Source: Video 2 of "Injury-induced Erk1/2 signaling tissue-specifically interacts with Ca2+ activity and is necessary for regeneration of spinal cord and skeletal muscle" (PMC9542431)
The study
The authors amputate the tails of Xenopus laevis larvae, follow regeneration of spinal cord and skeletal muscle, and test what Erk1/2 and Ca2+ signaling do in it and whether the two interact.

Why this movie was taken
By its caption, it is a control larva (no inhibitor) expressing the calcium sensor GCaMP6s globally (green, brighter when calcium rises), amputated at stage 39 and imaged alive about 1 day later with a fluorescent macroscope at 25x. Single panel; 0.5 Hz, i.e. 2 s per frame, about 3 min in total, played at 40x, with reduced resolution. The caption mentions arrows at the amputation plane and a 100 µm scale bar, but neither is visible in the two frames checked, and no clock is printed. Unsure: the narrow fluorescent strip could instead fit the study's Video 3 (stage-42 control larva, GCaMP6s only in the spinal cord, confocal at 40x, 10 to 13 min after amputation, also 0.5 Hz, 50 µm bar). Stage, tissue, orientation and scale should therefore not be assumed.

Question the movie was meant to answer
Is there calcium activity in the tail 1 day after amputation, and if so, where and how does it vary over time?

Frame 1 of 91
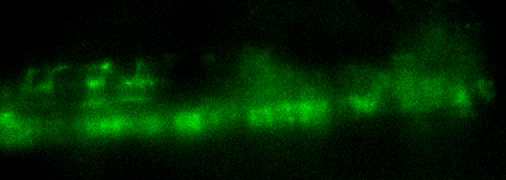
The tissue is a strip inside an amputated *Xenopus* tail whose cells carry GCaMP6s, a sensor that brightens when cytosolic calcium rises. A larval tail is built around the notochord, with the spinal cord above it and segmented muscle on either side. Neurons and muscle fibres normally let calcium in, or release it from stores, when they are excited, and the pump SERCA and exchange across the membrane clear it within seconds. In other work, wounding in *Xenopus* embryos raises calcium in neighbouring cells [PMC10918254]; in cut tails, immature muscle fires calcium transients needed to activate satellite cells [PMC11547152], and Sox2-positive neural stem cells line the cord's canal [PMC8137141]. The experiment asks whether such activity is present after amputation, and where and when it occurs.

At the start, sensor-bearing cells form a long, narrow band with several brighter stretches, while the fin, skin and muscle that should surround it stay almost dark. Global expression would normally light those tissues too, as it does in the study's other tails, so the band is probably the spinal cord with expression largely limited to it. The diffuse end, where the fluorescence stops, may then lie near the cut. Finer, branched or boxy profiles lie beside the band near its other end and could be cell processes or cell edges. The bright stretches may be cells with raised calcium, or cells that carry more sensor or lie in better focus; one frame cannot separate these.

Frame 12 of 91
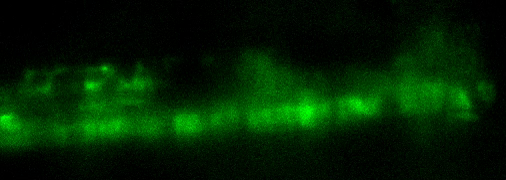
One small group of cells, or perhaps a single cell, in the middle of the band fires a calcium transient. Its GCaMP6s signal creeps up a little, then climbs from 8 s to a peak at 14 to 16 s, and is about halfway back by 20 s. Calcium probably enters through membrane channels or leaves internal stores faster than pumps can remove it; at 22 s the fall has stalled, so entry may be continuing or restarting.

A second, small source lying in the dim stretch near the fine profiles fires at the same moment, gaining about half its starting brightness between 8 and 14 s. The bright tissue between these two sites stays nearly constant, so general movement or focus drift is an unlikely cause. Nor did a wave of calcium cross that tissue; a shared nerve input or chance would explain the match better.

Beyond a dim gap, the next patch toward the diffuse end joins in. Its middle brightens by 14 s and its gap-facing side rises later, by about two thirds, to a peak at 20 s; the cells at the diffuse end gain a little by 18 to 20 s. This could be signalling between neighbours, but inside the patch the rise moves toward the active site rather than away from it, so it is not a simple wave spreading from there.

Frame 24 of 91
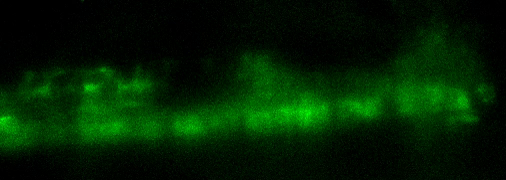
The active cell or small group in the middle of the band fires again before its first transient has fully cleared. Its GCaMP6s signal rises to a second peak near 26 s, about 12 s after the first, stays high until about 32 s, dips by 38 s and then gives a third, smaller bump at 40 to 42 s before falling by 46 s. This supports repeated firing: each fresh burst of calcium entry or store release probably outpaces the pumps for a few seconds. The frames cannot identify the source.

The neighbour beyond the dim gap behaves differently at the two peaks. Its gap-facing side is falling as the second peak arrives, but it rises again by about a quarter at 42 to 44 s, together with the third bump and with the cells just across the gap. A fixed relay would have worked both times, so the link, if any, is unreliable; shared input or chance remain possible.

Another small site fires alone at the end of the band away from the diffuse end, beyond the small source that lit near the fine profiles. Its signal gains nearly a third from 28 to 32 s, holds until 36 s and has faded by 46 s, so calcium activity is spread over several separate places. The fine profiles dim slowly over this time, which fits slight focus loss and does not explain these local rises.

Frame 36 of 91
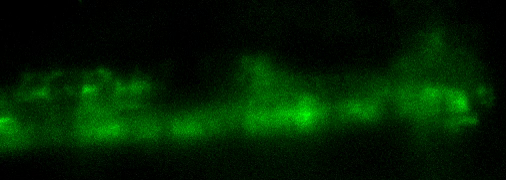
The active site in the middle of the band fires once more. Its GCaMP6s signal drifts up from 50 s, jumps from 60 s to a peak near 64 s, and has eased by 70 s. More than 20 s separate this peak from the previous bump, against 12 to 16 s earlier, so the cells fire irregularly rather than keeping a fixed rhythm. The event is also more focal: the stretch between this site and the gap loses about a fifth of its signal while the site brightens. Probably one cell or a tight cluster takes in or releases calcium while its neighbours clear theirs.

The far side of the patch beyond the gap flickers at 50 and 60 s, then falls as the active site peaks, which weakens simple relay across the gap. At the opposite end of the band, past the fine profiles, a bright patch gives a brief transient of its own: its signal gains about a third by 58 s and has returned by 68 s, with little change in the tissue between. It peaks about 6 s before the mid-band site and looks independent.

Near the diffuse end, a small spot brightens slowly from about 50 s to 66 s. That may be a slow calcium rise, but tissue beside it has been brightening steadily since the start, so a gradual focus change could account for part of it.

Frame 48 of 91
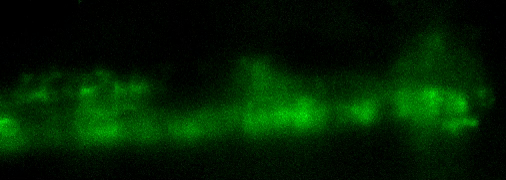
The active site in the middle of the band keeps firing before its calcium recovers. Its GCaMP6s signal peaks at 74 s, sags, and reaches a stronger peak at 84 s before dropping steeply by 92 s. With the 64 s peak, that makes a run of three rises about 10 s apart, so the long elevation is probably repeated bursts of calcium entry or store release arriving before the pumps have finished, rather than one continuous leak.

The neighbour beyond the gap climbs with the second of these peaks: its middle rises by about a fifth between 78 and 86 s and its far side is highest at 90 s. The cells of the block toward the diffuse end follow at about 92 s, when the active site is already falling. Peaks at 84, 86 to 90 and 92 s therefore run outward from the active site, as after the first transient, when the block also rose a few seconds late. This would suit a slow signal passed between cells, perhaps through gap junctions or a released messenger. But the 74 s peak had no such follower, part of the block had already brightened at 80 s, and no continuous front is seen, so chance alignment is not excluded.

The patch at the opposite end of the band gives a second, weaker transient at 84 to 86 s, while the small spot near the diffuse end fades.

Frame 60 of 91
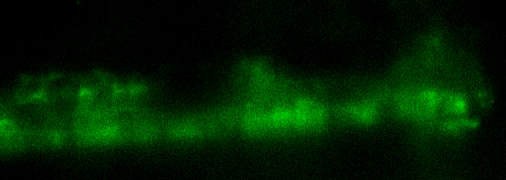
The active site in the middle of the band fires a smaller event: its GCaMP6s signal climbs from 100 s, peaks near 106 s and falls by 112 s, about 22 s after the previous peak. The neighbour beyond the gap takes part. Its gap-facing side gains by 98 s, before the active site has risen, and its far side peaks at 104 s, just ahead of the 106 s peak; both then fade together with the active site. Because the neighbour leads or matches, the active site cannot be triggering it. A common input, signalling in the other direction, or chance would fit better, and the two sides of the patch behave as separate cells or cell parts.

The small source near the fine profiles, which fired with the very first transient, fires again by itself. It is dim at 108 s, strongest at 112 to 114 s with a gain of about three quarters, and largely recovered by 118 s. The mid-band site is falling during that time and the tissue between stays steady, so this event looks like independent local firing, with pumps clearing a short influx or release within seconds. The cells at the diffuse end change little.

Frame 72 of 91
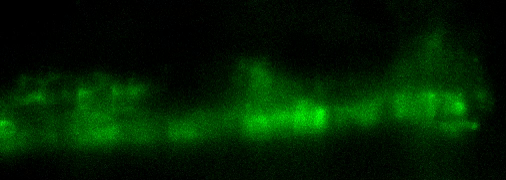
Calcium rises at several places at once, then switches to other cells. At 128 to 130 s the central part of the mid-band region gives a brief event, and the far side of the neighbour beyond the gap, the small source near the fine profiles and a dim patch between that source and the mid-band region all brighten within the same few seconds. Steady bright tissue between them does not change, so this is not a brightness or focus artefact. A shared input, such as axons running along a spinal cord, could recruit separated cells together, but the movie does not show one, and other events have come singly.

As these fade by 134 s, two other parts of the mid-band region switch on together at 138 to 140 s. The part against the gap becomes the brightest spot in the band at 142 s, a compact block with a sharp edge that probably marks a cell boundary. The end of the region away from the gap starts a slower, weaker climb at the same time, while the stretch between them does not rise. The cells toward the diffuse end also gain slightly at 136 to 140 s. The mid-band region therefore holds at least three separately active cells or cell parts. The 8 to 12 s since the central event could be a slow signal between touching cells, but simultaneous onset at both ends does not look like a front spreading from the centre.

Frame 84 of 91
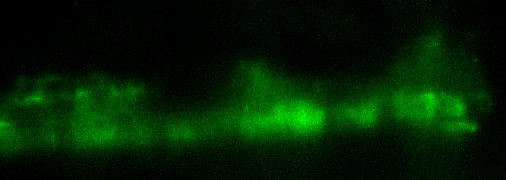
The far end of the mid-band region, away from the gap, turns its slow climb into a strong, discrete calcium transient. Its GCaMP6s signal has been edging up since about 140 s, jumps at 150 s, peaks at 152 s as a compact, sharp-sided block and is back near its starting level by 164 s. It stays above half its height for about 9 s. Probably a short burst of calcium entry or store release in one cell, or a tightly coupled pair, is superimposed on a smaller build-up and then cleared by pumps.

The part against the gap fades from its 142 s peak to 150 s but fires again, peaking near 156 s, about 4 s after the far end. The stretch between them gains only a little, so no front crosses the region. Both parts also began to rise together in the previous interval, so a common drive to these two cells is possible, as is coupling through processes too fine to see. The dim patch on the other side of the far end, and the gap-facing side of the neighbour, brighten briefly at about 152 s as well, though less.

By 162 to 166 s the inner cells of the region brighten to form a broader block. The neighbour's far side, quiet through these peaks, begins its own steep rise at 164 to 166 s, roughly 10 s later, which fits a delayed signal or independent firing equally well.

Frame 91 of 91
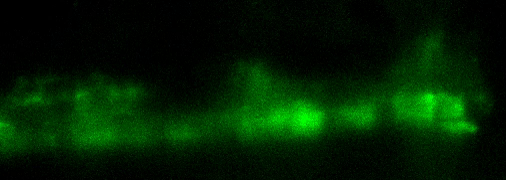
The neighbour beyond the gap completes a short calcium transient: its far side is brightest near 168 s, still raised at 172 s and clearly dimmer by 176 s, as expected when pumps outpace a brief influx or store release. As it recovers, the cells at the diffuse end gain calcium, with GCaMP6s signal rising in the block and in the small spot beside it by 178 to 180 s. The fine profiles at the other end do not sharpen, so a general focus change is unlikely, though a slight tilt could add to the rise. The bright patch at the opposite end of the band gives one more weak transient at 174 to 176 s.

In the mid-band region, the inner cells dim while the part against the gap brightens again by 180 s, so its cells still fire separately.

Over three minutes, this tissue shows repeated, irregular calcium activity at about half a dozen sites spread along most of the band, strongest in the middle, with no continuous wave. Separate sites sometimes rise within the same few seconds, as near 14 and 130 s, and sometimes in sequence or alone. That mixture permits shared input or slow local signalling but proves neither. The cells probably belong to the spinal cord, since surrounding tissue is nearly dark, but their type and any role in regeneration cannot be read from this movie alone.

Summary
Cells keep cytosolic calcium low with pumps and exchangers, and signal by briefly letting it in or releasing it from stores; GCaMP6s brightens while calcium is up. In this strip of *Xenopus* tail, probably spinal cord, the centre of a mid-band region fires repeatedly, peaking near 14, 26, 42, 64, 74, 84, 106 and 130 s. Its longest elevation resolves into three peaks about 10 s apart, so repeated bursts probably outran clearance. Firing then appears in adjoining cells or cell parts: the part against the dim gap peaks at 142 and 156 s, and the far end at 152 s. The neighbour beyond the gap peaks at about 20, 43, 50, 88, 104, 132 and 168 s. Cells at the diffuse end rise near 92 and 178 s. Toward the other end, a small source fires at 14, 113 and weakly 130 s, a second site at 30–36 s, and an end patch at 58, 86 and 176 s. The fine profiles dim slowly while parts of the diffuse end brighten slowly, so gradual trends may reflect tilt or focus drift.

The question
Partly. Calcium activity is present: local rises and recoveries within seconds, while neighbouring tissue stays steady, are hard to explain by drift. It is strongest in the mid-band region (around frames 8, 14, 33–43, 54, 66, 72 and 77–79), with activity beyond the gap (frames 11, 45, 53, 67, 85), at the diffuse end (frames 47, 90) and near the fine profiles and the end beyond them (frames 8, 17, 30, 57, 89). It is irregular, lasts from a few seconds to over 10 s, and shows no continuous wave. The movie may not be the one its caption describes. Fluorescence is confined to a narrow strip, whereas the study's file labelled as cord-only shows a whole glowing tail with a rounded bud. The strip therefore fits the cord-only recording made 10 to 13 min after amputation better than a globally labelled tail at 1 day. It cannot confirm the one-day time point and, without an uncut tail, cannot show that injury causes the activity.

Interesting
1. Separate sites sometimes fire together: the mid-band centre, the neighbour and the small source near the fine profiles all rise at about 12–14 s and 128–130 s, with steady tissue between. This could be shared input, such as axons running along a spinal cord. For these three sites the overlap exceeds what shifted timing gives, but they were picked after the events were seen, and a wider set of sites shows no excess. Confidence is high for the coincidences, low for a common cause. Longer recordings, then tetrodotoxin or synaptic blockers, would test it.

2. The dim gap is a sharp edge, but the neighbour beyond it is not silent. It rises with or just after some mid-band events (14, 84, 130 s), slightly before another (106 s) and not at others (26, 64, 74 s); over the whole record the two sides are not correlated beyond chance. The gap may be a boundary between cell groups or just cells with little sensor. A membrane label with neural and glial markers would identify it, and uncaging calcium or IP3 on one side, with and without gap-junction or purinergic blockers, would test whether signals cross.

3. Events differ in shape. The mid-band centre gives a train of peaks about 10 s apart at 64–84 s, while the far end gives a slow foot and then one large event at 152 s, above half height for about 9 s. The far end and the gap-facing part also start to rise together at 138–140 s, with no rise between them. Different calcium sources or cell types could explain this. Confidence is moderate, since overlapping cells could mimic a train. Faster, higher-resolution imaging with voltage-gated channel, ryanodine or IP3 receptor blockers would separate these.

